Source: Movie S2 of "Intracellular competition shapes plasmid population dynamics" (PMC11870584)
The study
The authors load E. coli DH5α with two plasmid variants joined as one dimer. Arabinose at 30°C induces a temperature-sensitive FLP recombinase that splits the dimer into separate plasmids. They then follow which plasmids each cell lineage carries.

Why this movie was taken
It is an example of the mother machine, a microfluidic device with narrow trenches, each holding a column of cells. The mother cell sits at the closed base of its trench; the base is not labelled here. The trenches were loaded with a mixture of cells carrying different dimers. Plasmids in the paper encode mScarlet-I (red) or mWatermelon (green); a cell with both should show a mixed colour. Blue/cyan is also visible, but its marker and the exact dimers are not stated. Methods give imaging every 40 min at 30°C, with about 4 h of growth before arabinose; whether this file follows that exactly is unsure. There are 70 frames, no printed clock or scale bar.

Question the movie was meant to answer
How does the colour composition within and between trenches change over time, before and after dimer splitting is induced?

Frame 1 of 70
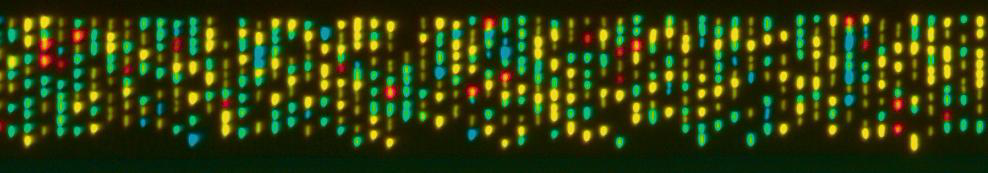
Each trench holds a single file of E. coli whose cells carry many copies of a plasmid dimer. While two variants stay joined, they replicate and are inherited as one molecule, so their ratio is locked. Once arabinose induces FLP, recombination should free them. Copies would then replicate and be partitioned at division partly by chance, as known for other high-copy plasmids [PMC3902917], letting variants compete until a lineage keeps only one. The mother cell at the closed base gives rise to progeny that push older neighbours toward the open end and out, so in time its lineage should fill the trench.

That takeover has not happened yet. Cells of different reporter composition sit beside one another in the same trench, as expected from mixed loading rather than shared descent. I read only two reporters here: the study's companion movies use the same display scale, running continuously from mScarlet-I alone to mWatermelon alone, so the apparent third marker is the mWatermelon-only end. On that reading many cells carry the two reporters in balance, another large group is mWatermelon-rich with little mScarlet-I, many are dim but mixed, and a minority show almost only one reporter, brightly or weakly. The dimers therefore probably differ in reporter strength. Many cells are short and separated by gaps, so the population has probably only just begun growing. The columns line up evenly at one end, probably the closed base, and are ragged at the other.

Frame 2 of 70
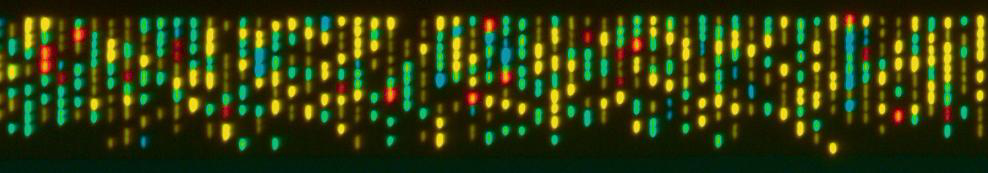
Growth is beginning to push the columns outward, and the cells nearest the open end are being lost. Columns stretch only about 1.2-fold in this interval, so most cells have barely left the lag after loading. In one trench the sequence of bright and dim cells carrying both mScarlet-I and mWatermelon stays in order as it moves outward. The outer cells move farther, as expected when each step adds the elongation of every cell behind it, and the two outermost cells are gone. In another trench an inner mWatermelon-dominated cell has lengthened and may be dividing. Other columns barely move, so growth is probably uneven so soon after loading.

Many cells at the aligned end stay put, which supports reading it as the closed base. Traceable cells keep their reporter mix, and dim cells stay dim, so their weak expression outlasts one interval. Trench composition is changing by displacement and loss, with no visible sign of plasmids segregating.

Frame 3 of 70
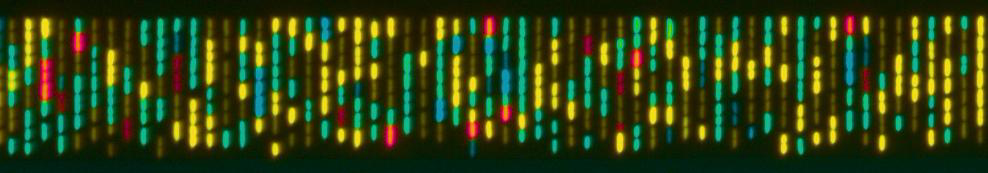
The cells now appear to be growing and dividing through most of the trenches, stretching their columns about 1.6-fold in one interval, so the population has probably left the lag after loading. Where single cells lay apart, pairs and short chains with the same reporter mix now lie end to end: mWatermelon-rich cells have become matching pairs, and cells carrying mScarlet-I with mWatermelon in balance have become short runs. Sisters that match are what an intact dimer should give, since every inherited copy carries both variants.

Each family pushes its outer neighbours along, and several cells near the open end have been expelled, so trenches are shifting from scattered founders to clonal blocks. Most are still mixed. Dim cells also form lengthening chains, so weak expression does not mean they are dead.

Many bright cells shift together away from the balanced middle of the scale, mWatermelon-rich cells toward mWatermelon and mScarlet-I cells toward mScarlet-I. Such a synchronous shift is not segregation. The brightest cells look saturated at their cores, so dilution of stored reporter as growth resumes probably lets their true ratio show.

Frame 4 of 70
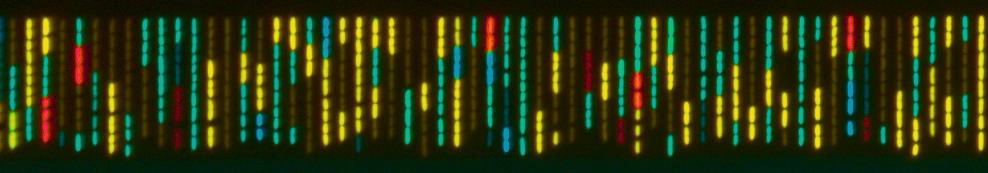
The lineages are now roughly doubling in each interval, and their growth is clearing the outer trench. Where one long or constricting cell lay, two separated cells of the same composition now follow each other, and a pair carrying mScarlet-I with mWatermelon has become four. One division per interval would be plausible if frames are about 40 min apart at 30°C. Because displacements add up, outer families have shifted by several cell lengths, and third-marker, dim and mixed-reporter cells near the exit have been lost.

Survival here follows position more than plasmid content: columns of dim cells push bright families outward, while in another trench an inner mWatermelon/third-marker family has expelled the differently marked cells ahead of it. Sisters still match, so there is no visible sign of segregation.

mScarlet-I cells have lost much of the third-marker tint reported last time, so that shift was transient and more likely display scaling or brief physiology than a lasting change in expression.

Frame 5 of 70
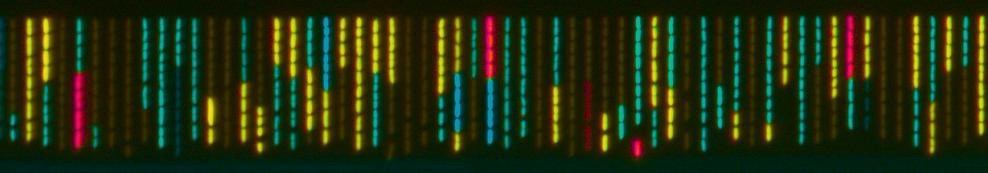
The families at the closed base are taking over their trenches, because one round of growth behind a family is now enough to expel its outer neighbours. In one trench a block of mWatermelon-rich cells and the mScarlet-I block beyond it each roughly doubled in length, pushing out the dim and differently marked cells ahead. Elsewhere, a base family carrying mScarlet-I with mWatermelon displaced a middle mWatermelon-rich family, which expelled the mScarlet-I cells at the exit. Several trenches now hold only dim cells, having lost their bright outer families.

Families with different reporters lengthened by similar factors, so plasmid content shows no obvious growth cost here. What is being fixed is the lineage closest to the base, a sweep between cells rather than competition between plasmids within a cell.

Blocks stay uniform with sharp borders, so the variants remain linked as far as reporter ratio can tell. mScarlet-I families moved together to the pure mScarlet-I end of the scale, which a fading bright signal or display scaling explains better than segregation.

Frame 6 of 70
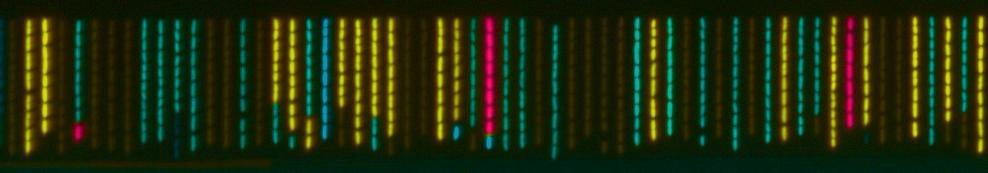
Mechanical turnover has now made most trenches essentially single-lineage, as base families fill them and expel nearly all the differently marked cells. In one trench the mWatermelon-rich base family has pushed out most of a long mScarlet-I block, leaving a remnant at the exit. Elsewhere an mScarlet-I family does the expelling, and dim families have cleared bright outer cells from several trenches. The winner is still set by position, with no consistent advantage for any reporter. Of about 60 base families, 17 are bright and balanced, 20 are mWatermelon-rich, 20 are dim and mixed, and only 3 look dominated by one reporter.

Within each class the families have nearly identical ratios, as copies of one dimer should. Dim families remain similarly weak as they grow. Since growth dilutes stable proteins, this suggests steady low expression rather than a fading inheritance, perhaps from a dimer with weaker reporters.

Families that fill their trenches stay uniform, so dimers still appear linked. If the 40-min interval holds, about 3.3 h have passed and arabinose is close. Near-clonal trenches are a good starting point: once the last outer founders leave, new reporter mixes within a lineage would point to plasmid segregation rather than mixed loading.

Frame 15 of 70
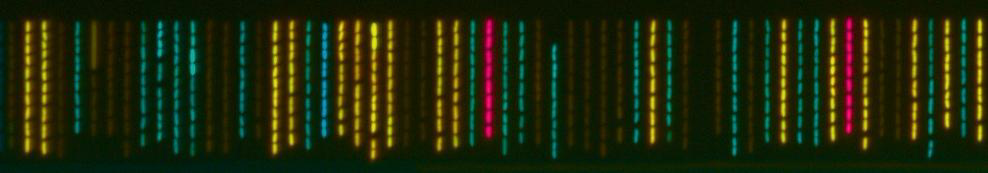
The last differently marked founders leave the trenches almost at once, and each trench then holds a single reporter family that stays nearly uniform for several generations. Late in the interval that uniformity begins to break. In a few adjacent trenches of cells carrying mScarlet-I with mWatermelon, close kin now differ, some richer in mScarlet-I and others in mWatermelon. In one mWatermelon-rich family the base cells also begin to lose their minority mScarlet-I. Opposite shifts within one trench cannot come from display scaling or mixed loading. At 40 min per frame, about 9 h have passed, so this is probably the first visible sign that FLP has split dimers, after a lag for recombination, copy-number drift and dilution of old protein. Expression noise remains possible until the differences are inherited.

Some changes are not segregation. One wide cell brightened without clearly changing its reporter mix and then disappeared, while a long, dim cell persists at one base, perhaps blocked in division. One mWatermelon-rich trench lost its visible cells, and a mixed-reporter family in another trench retreated from its base, then refilled it from the survivors.

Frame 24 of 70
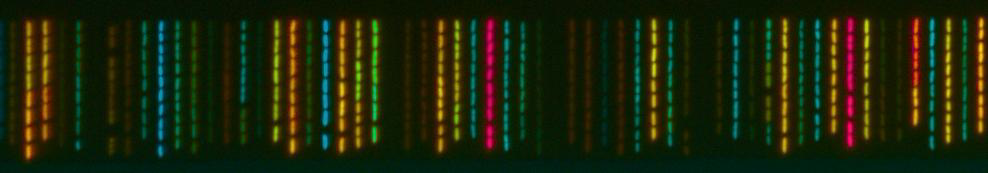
FLP has very probably split dimers across much of the population, because new reporter mixes are now inherited, which argues against simple expression noise. In one trench, mScarlet-I/mWatermelon cells near the base become richer in mWatermelon. Their descendants fill the trench, then a second, still stronger mWatermelon shift spreads outward from the base. Such steps fit unequal partitioning of freed plasmids, with old mScarlet-I diluted over later generations.

One family goes all the way. An mWatermelon-rich lineage loses its remaining mScarlet-I from the base outward and by about 13 h is uniformly at the mWatermelon end, where it stays, the first lineage that looks fixed. Other mWatermelon-rich families drift the opposite way and dim as mWatermelon falls, and a balanced base family is becoming strongly mScarlet-I-rich. Position still decides survival. One trench produced mWatermelon-rich and later mScarlet-I-rich outer cells, and both groups were expelled while the inner cells remained mixed.

Dim families now diverge too, so they also carry two weak reporters. The three trenches dominated by one reporter from the start stay unchanged, as expected if they hold no distinguishable partner, which shows the drift elsewhere is not a general change in signal. Some trenches lost their visible cells altogether, which is lineage loss, not plasmid fixation.

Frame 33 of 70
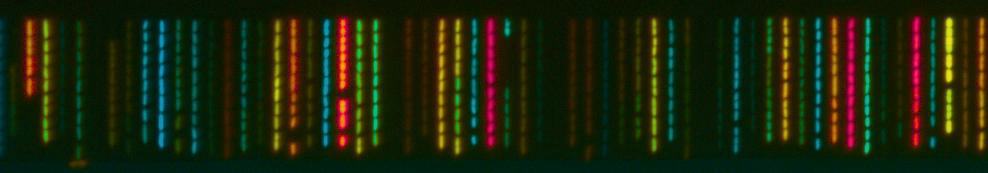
Some lineages are now reaching the end of segregation, having apparently lost one variant. The base family that was becoming mScarlet-I-rich moves in successive steps to an mScarlet-I-dominated state that then holds for several frames, matching the trenches that never varied. At the other extreme, a second mWatermelon-rich family and one dim family join the lineage already at the mWatermelon end. Still, these are few: about five families of more than fifty look single-reporter.

Elsewhere the contest stays open. A balanced mScarlet-I/mWatermelon family loses most of its mScarlet-I from the base outward and comes to resemble the families that started mWatermelon-rich, so it probably still holds some mScarlet-I plasmids. An mWatermelon-rich family does the reverse: over about three frames mWatermelon falls from the base outward, leaving a dim family with more mScarlet-I, as expected if its mScarlet-I variant is the weaker reporter. One base lineage repeatedly sheds mWatermelon-rich progeny, then mixed ones, as expected if the mother keeps both plasmids while unequal divisions send out skewed branches.

Two families also brighten strongly and their cells look wider, one becoming mScarlet-I-rich, the other still mixed. More plasmid copies or slower dilution could explain this. Their brightest cores look saturated, which exaggerates width and pulls strong mScarlet-I toward a mixed appearance, so brightness alone does not indicate fixation.

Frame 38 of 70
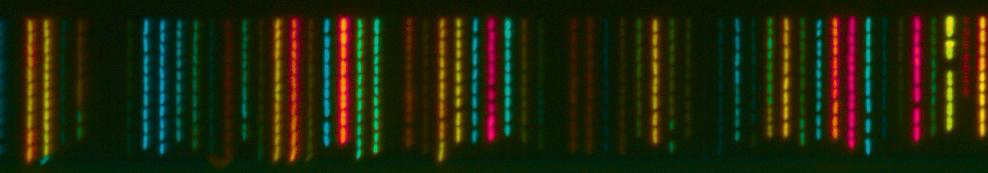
Mixed mothers are persisting while the skewed branches they produce are swept out, so segregation within a trench need not end in takeover. In one trench, mScarlet-I-rich cells beyond a mixed base family are expelled, and a weaker mScarlet-I-rich group then follows them outward. Another trench loses outer cells that had shed most of their mScarlet-I, leaving a mixed family. A weakly expressing family likewise keeps producing mWatermelon-rich cells, so its mother probably still holds both plasmids.

When the shift reaches the base, it can spread along the whole trench. Two balanced families become mScarlet-I-rich, though both are still short of the pure state. A dim family that began mWatermelon-rich is now mScarlet-I-dominated from the base outward, its outer kin already gone. It is close to fixation, and its weak signal fits loss of the stronger mWatermelon reporter.

In one mWatermelon-rich family, mScarlet-I rises relative to mWatermelon while similar neighbours hold steady, so this is drift inside one lineage rather than a change in display.

A few survivors at another base refill their trench, lengthening about 1.5-fold per frame, slower than the early doubling. One dim family disappears, probably lineage loss rather than fixation.

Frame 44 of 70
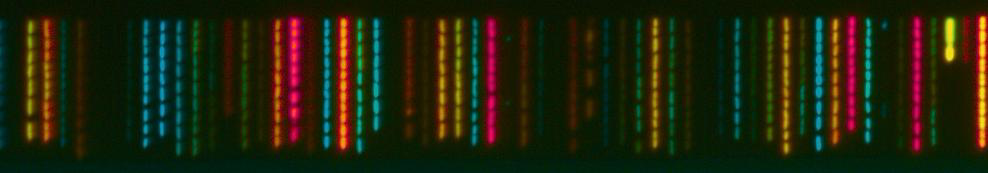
Segregation continues toward both ends, but impaired growth now also decides which plasmids remain. An mScarlet-I-rich family has become mScarlet-I-dominated along its trench and stays so, suggesting its mother lost the competing variant. In the opposite direction, the family that took successive mWatermelon steps from a balanced start loses nearly all its mScarlet-I, and a dim family reaches the mWatermelon end. Two neighbouring mixed families drift oppositely, one toward mWatermelon and the other toward mScarlet-I, as chance partitioning would allow.

Other branches still fail to take over: one family sends an mScarlet-I-rich group from mid-trench to the exit while its base stays mixed. Another family that had become mScarlet-I-rich along its trench returns toward a mixed state from the base outward, so its mother probably kept both plasmids.

One bright, wide mixed family abruptly loses its outer cells. The remaining base cell lengthens only about 1.4-fold over four intervals without visibly separate daughters, favouring slow dilution as a cause of its brightness. An mWatermelon-rich family becomes irregular at its base and then almost disappears within one interval, probably through death or lysis, removing its plasmids regardless of their competition.

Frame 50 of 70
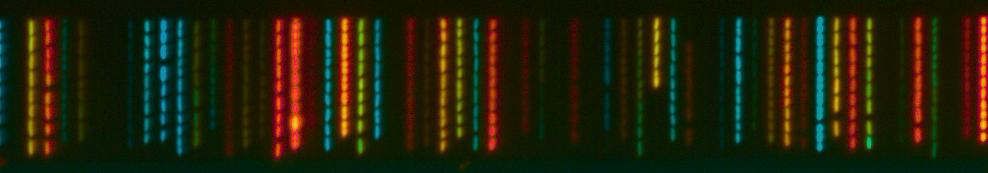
Segregation keeps turning in both directions, because mothers that still hold competing plasmids can alter what their trench inherits. One mixed family becomes mScarlet-I-rich from the base outward, until most of its trench has shifted. Beside it, a wide mScarlet-I-dominated family carries a swollen, very bright cell outward about 1.4–1.5-fold per frame as cells behind it grow. That cell looks mixed at its core, but its rim stays purely mScarlet-I, so a saturated mScarlet-I signal explains it better than a surviving mWatermelon plasmid.

A family that had lost nearly all its mScarlet-I regains it from the base outward, so its mother must have kept a minority of that plasmid, and earlier calls of fixation by ratio remain provisional. In at least two mWatermelon-rich families mWatermelon falls and mScarlet-I takes over, leaving dimmer cells. Elsewhere, an mWatermelon-rich branch is expelled and the mixed family behind it persists.

The bright, wide mixed cell constricts, loses its basal portion, then its remnant drifts out, leaving no visible lineage. A dim family that had lost contact with its base also leaves, ending that contest without fixation. mScarlet-I-dominated families in separate trenches shift slightly together in single frames and back, which is probably display scaling.

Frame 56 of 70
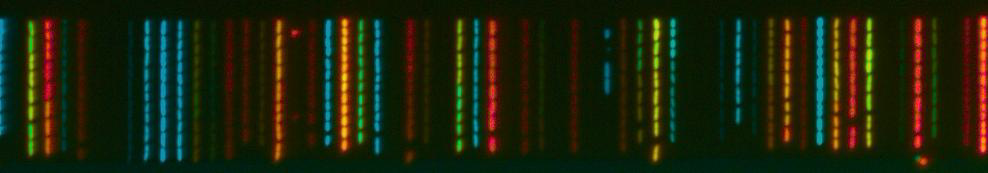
Fluctuating plasmid ratios and lineage death are now deciding outcomes together. The family that had turned mScarlet-I-rich beside the wide mScarlet-I-dominated one moves back toward a mixed state, so its mother probably kept both plasmids. Its cell cores change before the bright neighbour is lost, so glare alone does not explain it.

The wide family expels its swollen, very bright cell, stays uniformly mScarlet-I-dominated for several frames, then vanishes within one interval except for a remnant near the base. Lysis or ejection could explain this; either way, any fixation there is lost. Another mixed family breaks up, detaches from its base, regrows, then disappears.

Other contests tilt toward mWatermelon. One family loses its outer cells, and mWatermelon-rich survivors refill the trench; another shifts while older mixed cells remain nearest the exit. A broken mWatermelon-dominated family also refills, keeping its ratio, as expected if no mScarlet-I plasmid is left to return. A dimmer mWatermelon-dominated one barely lengthens, suggesting impaired growth. Several formerly mWatermelon-rich families now sit at the mScarlet-I end as dim, uniform columns.

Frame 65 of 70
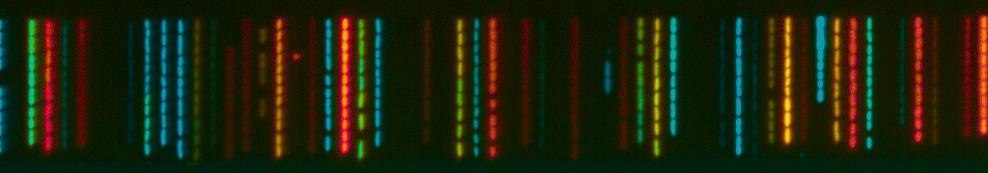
Mothers at the closed base are still turning over their plasmid mix, about 28–34 h, at the assumed interval, after kin first began to differ. The clearest case is a bright family rich in mWatermelon with some mScarlet-I. It loses mScarlet-I step by step from the base outward until its trench matches the families that started mWatermelon-rich, the state it had left earlier. This is the same lineage swinging back, so both plasmids probably still coexist in its mother.

Two mixed families diverge and hold, one becoming more mScarlet-I-rich, the other staying mWatermelon-rich. Another mixed family brightens after expelling its last mScarlet-I-richer cells. One dim family completes its shift from mWatermelon to mScarlet-I, while another exports an mWatermelon-rich branch and stays mixed.

Physiology again intervenes. A swollen mWatermelon-dominated cell is pushed out by thinner kin, and a wide mWatermelon-dominated family in another trench abruptly loses its outer cells. An isolated mWatermelon-dominated family detached from its base scarcely grows. One dim mScarlet-I family disappears.

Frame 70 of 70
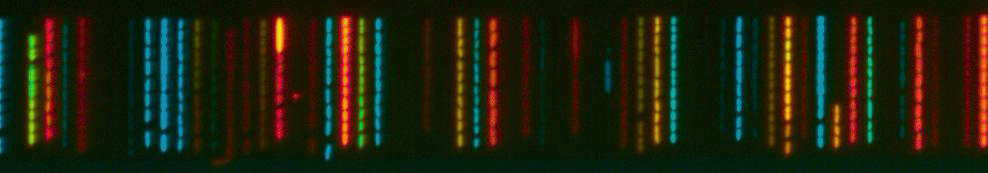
At the end of the movie, about 46 h in at the assumed interval, mixed mothers are still re-seeding their trenches. In at least two families, mWatermelon-rich outer branches are expelled and more mixed progeny follow from the base. Another mWatermelon-rich family regains mScarlet-I signal from its base outward, so its mother probably still carried that plasmid as a minority. One mWatermelon-dominated trench becomes uniform again as its last outer kin with residual mScarlet-I leave.

One base cell lengthens, then stalls and brightens strongly while the cells beyond it become mScarlet-I-rich. It looks mixed at its core, but its flanks match its mScarlet-I-rich kin, so it has probably shifted too and its core is saturated. Slow dilution or rising copy number could explain the brightness. Another mixed family loses its basal cells; survivors near the exit grow slowly and keep their reporter mix, but their mother is gone.

The wide mWatermelon-dominated family that had lost its outer cells refills its trench within one interval, about 1.5-fold, so it was not growth-impaired. About half of the surviving families now sit near one end of the ratio scale, while the rest still look mixed. Small, simultaneous shifts in the mScarlet-I-dominated trenches look like display scaling.

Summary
Each trench is a spatial filter. Cells nearest the closed base push their neighbours out, so the base lineage takes over, and the mother's plasmid mix then sets the trench's future. Times assume 40 min per frame. From 0 to 3.3 h (frames 1–6), mixed founders left lag, came to double about once per frame and were expelled until most trenches held one family with matching sisters, as expected of intact dimers. Between frames 6 and 15 (3.3–9.3 h), spanning the probable arabinose addition, trenches at first stayed nearly uniform, then kin began to differ. By 15 h (frame 24), new reporter mixes were inherited, very probably because FLP had freed plasmids to replicate and be partitioned partly by chance; one lineage already looked mWatermelon-only by 13 h. From about 21 h (frame 33), more lineages reached either end, while others drifted, reversed or stayed mixed. Branches that arose beyond the mother were swept out; shifts at the base spread along the trench, some later reversing. Around a quarter of the base families lost their visible cells or their growing mother. At 46 h (frame 70), about half of the survivors looked single-reporter and the rest still mixed.

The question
Largely answered. Before splitting, composition becomes uniform within trenches but stays different between them (frames 1–6, with frame 5 showing the sweep): this is competition between cells. The families fall into three tight classes, balanced and bright, mWatermelon-rich, and dim, plus three single-reporter trenches. Later, families diverge within and between trenches (frames 15–70), while the single-reporter trenches do not, so the drift is not a general change in signal. That fits segregation after dimer splitting. The apparent third marker is the mWatermelon-only end of the same two-reporter scale used in the companion movies. The movie does not show the induction time, the dimer identities or an uninduced control, so cause and lag are inferred. Ratio also cannot prove fixation: one family that had lost most of its mScarlet-I by 21 h (frame 33) regained it by 33 h (frame 50), and saturated bright cells look falsely mixed.

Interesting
First, some base lineages stay mixed for over 30 h after divergence begins, repeatedly exporting skewed branches. High copy number, even partitioning or unsplit dimers could preserve both plasmids. Persistence is fairly certain, the cause is not. Measure copy number and intact dimers in sorted mixed cells, with a no-FLP control.

Second, the starting classes seem to end differently. About 12 of 17 surviving mWatermelon-rich families finish near one end, several as dim mScarlet-I families, but only about 3 of 13 bright balanced ones do. Reporter strength may alter copy number or competition, or the scale may simply hide a weak minority reporter. The numbers are small and the cut-offs mine, so confidence is moderate for the pattern and low for the cause. Repeat with known dimers, fixed-scale raw channels and plasmid counts.

Third, some bright, wide families stall, break up or vanish, although another wide family regrew. Excess plasmid copies or expression may burden cells, or slow growth may concentrate reporter. Confidence is low. Track growth and unsaturated brightness before loss, measure copy number, and compare low-expression and plasmid-free controls, with a death stain to separate lysis from ejection.

